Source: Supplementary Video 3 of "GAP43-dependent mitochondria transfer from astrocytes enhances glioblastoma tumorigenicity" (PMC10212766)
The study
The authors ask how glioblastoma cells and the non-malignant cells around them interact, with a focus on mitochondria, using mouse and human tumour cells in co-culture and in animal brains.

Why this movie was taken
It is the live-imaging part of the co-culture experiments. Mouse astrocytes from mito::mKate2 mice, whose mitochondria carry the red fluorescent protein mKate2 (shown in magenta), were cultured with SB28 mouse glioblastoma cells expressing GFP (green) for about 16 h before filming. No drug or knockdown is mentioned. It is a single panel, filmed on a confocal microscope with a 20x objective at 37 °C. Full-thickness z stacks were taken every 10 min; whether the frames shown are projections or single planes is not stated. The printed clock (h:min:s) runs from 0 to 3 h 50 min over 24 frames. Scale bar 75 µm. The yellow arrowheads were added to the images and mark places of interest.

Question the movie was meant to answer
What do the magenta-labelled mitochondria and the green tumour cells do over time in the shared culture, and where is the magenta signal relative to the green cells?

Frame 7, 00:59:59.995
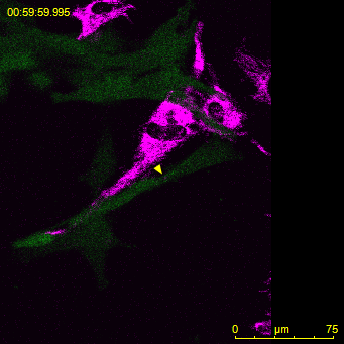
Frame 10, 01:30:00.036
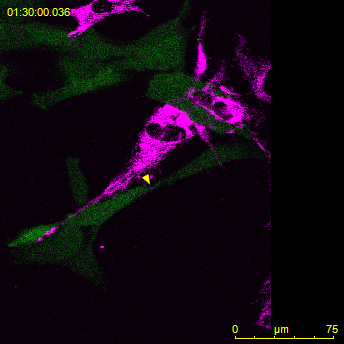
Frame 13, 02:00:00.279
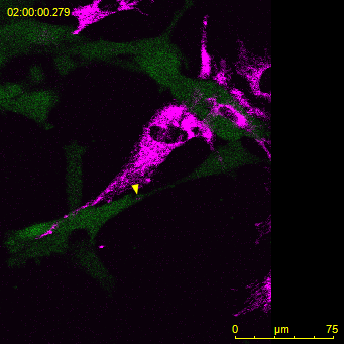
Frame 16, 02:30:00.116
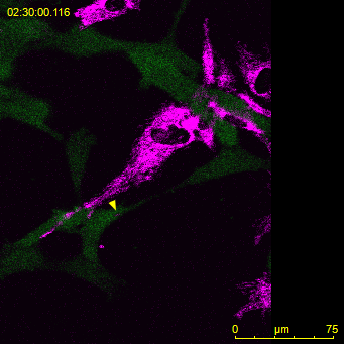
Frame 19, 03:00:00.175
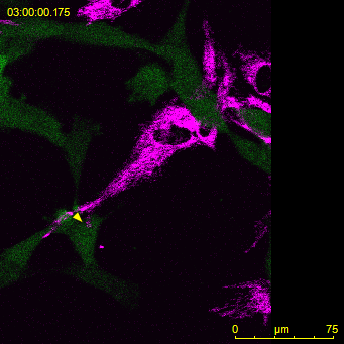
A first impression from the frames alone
A tumour cell carries an astrocyte-origin mKate2 speck away after sliding contact, with no visible bridge. Seen: a faint mKate2 speck sits where the elongated tumour cell narrows beside the larger astrocyte's process. It then moves rearward with the tumour shoulder, slowing as that shoulder recoils, and is a distinct point inside the GFP outline at 3:20-3:50 while another mKate2 particle outside stays fixed. Known: only astrocytes express mKate2 here, and other co-cultures pass mitochondria through bridges, vesicles or engulfment. Inference: the tumour cell picked the speck up during close sliding contact and now carries it inside or stuck to its surface. The track is ambiguous at 3:00-3:10, when an astrocyte branch and an mKate2 cluster lie at the same place, so the late speck may be a second fragment.

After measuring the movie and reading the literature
Tumour cell draws in an astrocyte mitochondrial speck
In one filmed event, a speck of astrocyte mitochondrial signal moves with a brain-tumour cell's retreating shoulder and away from where it was first seen, as the paper itself reports, but how it was picked up, whether it is inside the cell and whether it is one speck throughout cannot be told from the movie.

What cannot be tested comes first. The file holds no z stacks, membrane label or surface quench, so whether the speck is inside the tumour cell, and how it got there, are untested. All that follows is one event in one cell; the other two movies are rotations of fixed cells.

Only astrocytes make mKate2 here, so a magenta speck on a green tumour cell came from an astrocyte. The speck is real as a track: it beats a matched null in 16 of 19 frames. The three that fail are frames 13, 17 and 18. From 1:10 to 2:20 it sits where the tumour cell narrows to a green thread, and at 2:30 inside the shoulder. It moves 59 pixels almost straight between 1:10 and 2:30, and all 17 along-axis steps from 0:50 to 3:40 have one direction, while the astrocyte moves less than a pixel. The tumour shoulder retreats over the same span. But single steps do not match the shoulder (r = 0.02), and registration of the green signal moves only 9 pixels where the speck moves 63. That last test is weak on smooth GFP, yet together they mean passive carriage is not shown; transport inside the cell or along its surface fits as well.

Two parts of the first reader's account weaken further. 'No visible bridge' holds for magenta signal, but an unlabelled bridge would be invisible. And identity is unsure from 2:40: the speck is faint at 2:40-2:50, its signal trebles at 3:00-3:10, and a branch is seen beside it at 3:00. A matched null does not prove that the branch joins the speck, so I withdraw that claim from my first draft. The last frame has two specks.

The source paper reports this event: the video legend describes transfer, shuttling back and forth between daughter cells, and retention in the lower daughter. Extended Data Fig. 6c shows the same cell with side views that place the speck at the level of the green cytoplasm, too coarsely to tell inside from surface. Fig. 3c shows actin-positive connections holding mitochondria in fixed co-cultures. The nearest outside work, PMC13578765, films mitochondria in labelled nanotubes between tumour cells.

What remains is a small correction: at 10-minute sampling no reversal is seen, so 'back and forth' is not supported by the displayed frames, though faster shuttling is possible. Pickup by nibbling stays possible and unsupported. Original z stacks with membrane and actin labels would decide.

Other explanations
1. Pickup through an actin bridge without mitochondria in it (the paper's mechanism, shown in fixed cells in Fig. 3c). Neither astrocyte membrane nor actin is labelled here, so 'no visible bridge' does not test it. About 40%.
2. Close-contact uptake or nibbling during sliding. Nothing seen favours it. About 25%.
3. Acquired before filming, or debris stuck to the surface; a loose particle lies outside. About 35%.
(1-3 concern how the speck got there.)
4. The late speck (3:00-3:50) is another fragment. For: signal trebling in frames 19-20, weak speck in 17-18, a branch seen in frame 19. Against: branch-to-speck path not above null. About 60%, with several fragments included.
5. Active transport inside or along the tumour cell rather than passive carriage. For: no step match with the shoulder and no matching green registration. About 45%; compatible with 1-3.
6. The paper's back-and-forth shuttling between daughters. Against: no along-axis reversal in 17 of 17 steps, frames 6-23. A GFP thread joins upper and lower parts until about 2:30, so two recent daughters are possible; no rounding or mitosis is seen in 24 frames. Shuttling faster than 10 min cannot be excluded. About 15%.
7. Noise or bleed-through for the whole track: under 5%.

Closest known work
Nearest: PMC10212766 (source, opened): same cell and speck, already called transfer and retention. Left as new: only that the filmed motion is one-way at 10-min sampling and that identity is uncertain from 2:40; a correction of description, not a finding.
PMC13578765 (opened, passages): live mitochondria through actin-labelled nanotubes among GBM cells, and direct contact astrocyte-to-GBM transfer by flow cytometry. Differs: visible bridges.
PMC6929151 (opened, passages): GBM-astrocyte contact co-culture, nanotubes and mitochondrial transfer.
PMC10598779 (opened, passages): live mitochondria in nanotubes between glioma cells.
PMC7956485 (abstract only, a lead): trogocytosis between non-immune cells.

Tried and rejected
Shoulder by half-fall along a line centred on the speck: partly circular and wrong in frames 6, 7, 17, 18; replaced by a fixed axis, undefined in frame 8. Green registration as an independent test of carriage: did not follow the speck, and weak for smooth GFP. My first claim that an astrocyte path to the speck rises above null in frames 18-20 is withdrawn after 200-point nulls. First noise control was not matched for search window; the matched one left 3 of 19 frames unsafe. Arrow pixels were masked and may hide signal. Drift rejected. A second speck lower in the body was looked for: one weak maximum (31, frame 21), not claimed. Literature searches for non-nanotube or trogocytic mitochondrial transfer in glioma found no direct match; they cover PMC titles and abstracts only.

